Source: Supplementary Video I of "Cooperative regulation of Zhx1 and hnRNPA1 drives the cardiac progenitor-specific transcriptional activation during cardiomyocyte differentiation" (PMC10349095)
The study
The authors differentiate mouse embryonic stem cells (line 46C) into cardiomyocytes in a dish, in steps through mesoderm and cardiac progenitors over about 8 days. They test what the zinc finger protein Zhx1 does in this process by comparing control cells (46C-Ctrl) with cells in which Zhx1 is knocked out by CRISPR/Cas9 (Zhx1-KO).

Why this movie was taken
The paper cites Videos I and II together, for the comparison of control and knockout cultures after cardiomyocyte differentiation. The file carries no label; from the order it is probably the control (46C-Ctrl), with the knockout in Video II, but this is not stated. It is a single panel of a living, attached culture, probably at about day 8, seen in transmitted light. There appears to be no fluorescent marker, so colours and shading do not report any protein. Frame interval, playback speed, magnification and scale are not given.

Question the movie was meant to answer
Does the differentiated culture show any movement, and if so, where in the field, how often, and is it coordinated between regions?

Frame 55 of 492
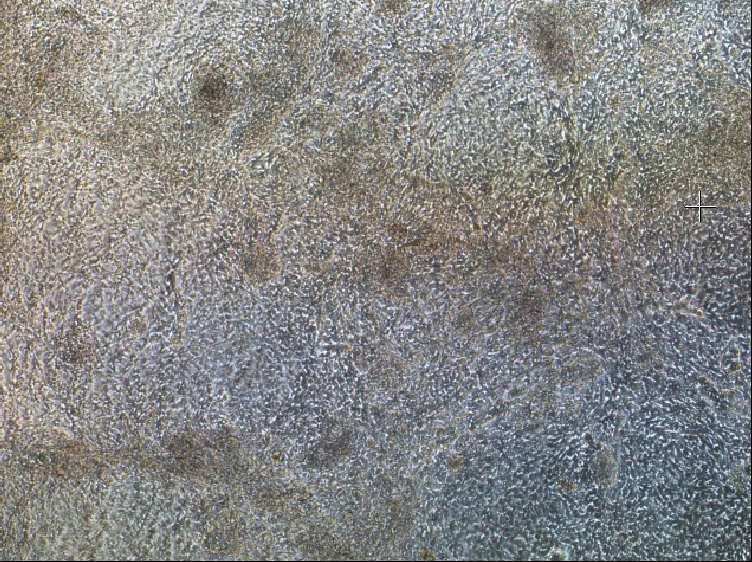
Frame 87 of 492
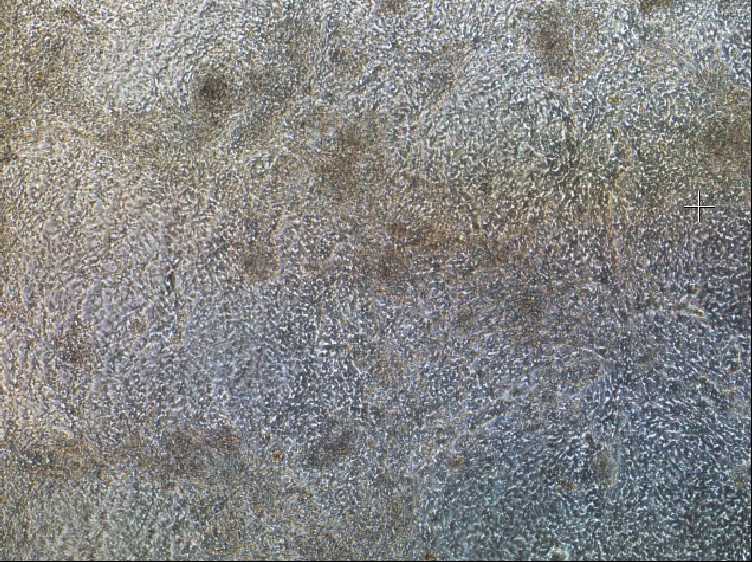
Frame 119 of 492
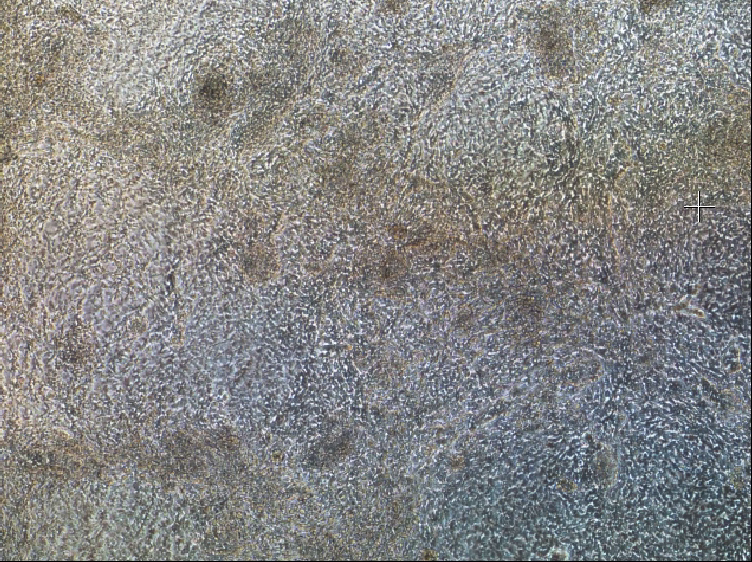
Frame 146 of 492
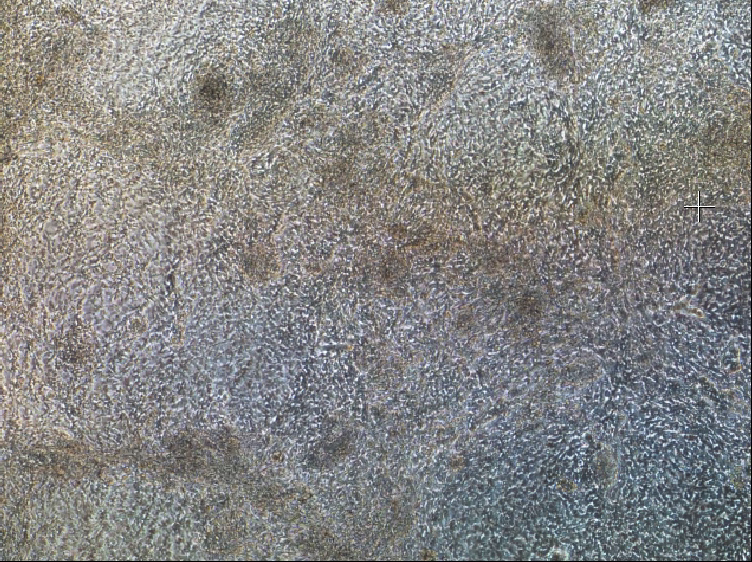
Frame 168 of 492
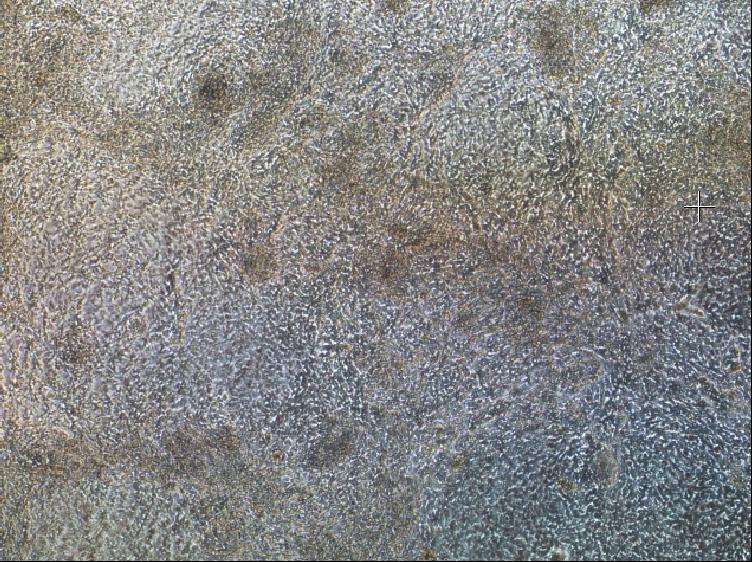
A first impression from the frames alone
The right edge leaves one stable phase with the centre and settles near another. Seen: the right edge starts together with the region above the centre at 38, 85 and 128, slightly early at 169, well early at 208, and from then on trails the preceding central onset by about 22 to 36 frames without drifting through a full cycle. Two fully independent oscillators would be expected to keep slipping. Inference: the two are weakly coupled and moved from in-phase locking to a looser late-phase relation after a brief slip (relative coordination). Near-equal natural rates plus irregularity remain a simpler rival, and only seven late cycles are available.

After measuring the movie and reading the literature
One muscle patch drifts ahead of its neighbour
In one movie of beating mouse stem-cell heart muscle, the upper right patch starts together with the central patch on the first 3 of 10 paired beats and ahead of it on the other 7, but ten beats are too few to tell real locking from two nearly equal clocks drifting slowly apart.

What could settle the cause (about 100 beats, a cut, blocked gap junctions) cannot be tested here, and the available tests do not establish coupling.

The first reader's timing is right. In one movie with 10 paired beats, the muscle at the upper right edge starts together with the centre on the first 3 (frames 38, 85, 128), about 9 frames early on the fourth, and 16-22 frames early on the last 6. That is the same as 23-36 frames behind the previous central beat. The camera refreshes every 4.34 screen frames on a steady clock, so the shift exceeds timing error and is not a recording fault.

The anatomy needs correcting. The upper block contracts nearly at once. The strip beneath it belongs to the central wave, which spreads from a patch left of centre to the right. A lower-right patch starts within 6 frames of that starting patch on 10 of 10 beats.

The cause is open. Weak coupling predicts a lag to which the edge is pulled back. Against the touching strip the lag slides from 35 to 21 frames and then stays at 13-18, and late edge intervals vary with those of the strip (r=0.78) and the following central interval (r=0.81), on 5 intervals each. Pairing with the preceding central beat gives r=-0.77.

Two independent clocks explain most of it. The edge gains 2-3 frames per beat, so a full slip would need about 16-19 beats; its absence in 10 is no evidence of coupling. A straight drift fits as well as a step, or better, depending on the partner. The lead still creeps up late. Uncoupled simulations give as narrow a plateau in 9-23% of runs; other nulls gave 3-12%, with partner and window chosen after looking. 'Leaving one stable phase' rests on three beats.

In the probable knockout (Video II) clumps clearly slip, so independence is detectable; one pair there drifts and then fires together for two beats. Video V shows wandering and locked pairs. None of the 4 other movies clearly repeats the pattern, and 2 of them could not test it.

The paper text searched and Figures 1, 2, 3 and 6 give no rhythm analysis; supplementary figures were not available. Loss and recovery of synchrony between coupled heart-cell networks is published (PMC3123623), as are moving pacemaker sites (PMC8920264). This is at best one short further case. A long recording would decide: a lag histogram that stays peaked favours coupling, a flat one drift, and a cut between strip and edge would test cause.

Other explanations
1. Weak coupling pulls UR to a late lag (the first reader's idea). About 30%. For: lag after R strip falls 35, 35, 30, 27, 21 and then stays 16, 14, 18, 17, 13, 13, like a relaxation; interval correlations 0.78 and 0.81 (5 intervals). Against: P from 0.03 to 0.23 depending on partner and null; lead still growing; partner and window chosen after seeing the data; r=-0.77 for the preceding-C pairing.

2. Two stable phases with in-phase locking first. About 5%. Against: the first phase is 3 beats of 10; uncoupled simulations look as step-like in 18-45% of runs; against R strip there is one sliding lag.

3. Slow conduction from the central tissue into UR, or a circulating wave. About 4%. For: late maps order the regions this way; the upper middle patch follows UR by 7-13 frames on 9 of 10 UR beats and misses one. Against: a 13-18 frame gap between R strip and UR, UR starting as a block, and the centre starting from P on its left side.

4. Recording artefact. About 1%. Steady camera clock; passive pulling would not change the lag.

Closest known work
Nearest, opened: PMC3123623. Two cardiomyocyte networks joined by fibroblasts synchronise, lose synchrony and recover it, with asynchronous spells under 30 beats, scored from video. Same: intermittent coordination of two beating units. Differs: engineered single-cell networks, longer records. Left as new here: only a lag that shifts by about a third of a cycle and then changes little for 6 beats in an unpatterned culture, in one movie.

PMC8920264 (opened): pacemaker sites move between beats in stem-cell cardiomyocyte sheets on electrodes; not two regions changing phase.

PMC4710702 (opened): regional calcium synchrony in human iPS-cardiomyocyte clusters and its loss in culture; correlation maps, no phase history found in the passages read.

PMC12900431 (not opened; abstract): phase resetting and entrainment zones in hiPSC-cardiomyocyte spheroids under stimulation; a mechanism for lag locking.

PMC8178324 (not opened; abstract): how clusters settle on a common interval.

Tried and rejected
- Recorder stutter or splice: clock residual below 2 frames.
- One right-edge unit: segmentation splits it into UR, R strip, a low patch firing about every second central beat, and LR.
- UR trailing C beat by beat: r=-0.77, against 0.81 with UR leading; with 5 intervals neither is firm.
- Rotating wave: gap between R strip and UR, and wrong start side in C.
- Step versus drift: not separable against C, drift favoured against P and R strip.
- Upper-left region as an in-movie slipping control: R=0.14 against C, but it misses beats and shares some onsets with C, so only suggestive.
- Caveats: onsets in Videos II and V are automatic and not hand-checked; the Video III period search mixes fundamental and harmonic; R strip and lower UR traces contaminate each other at low threshold.

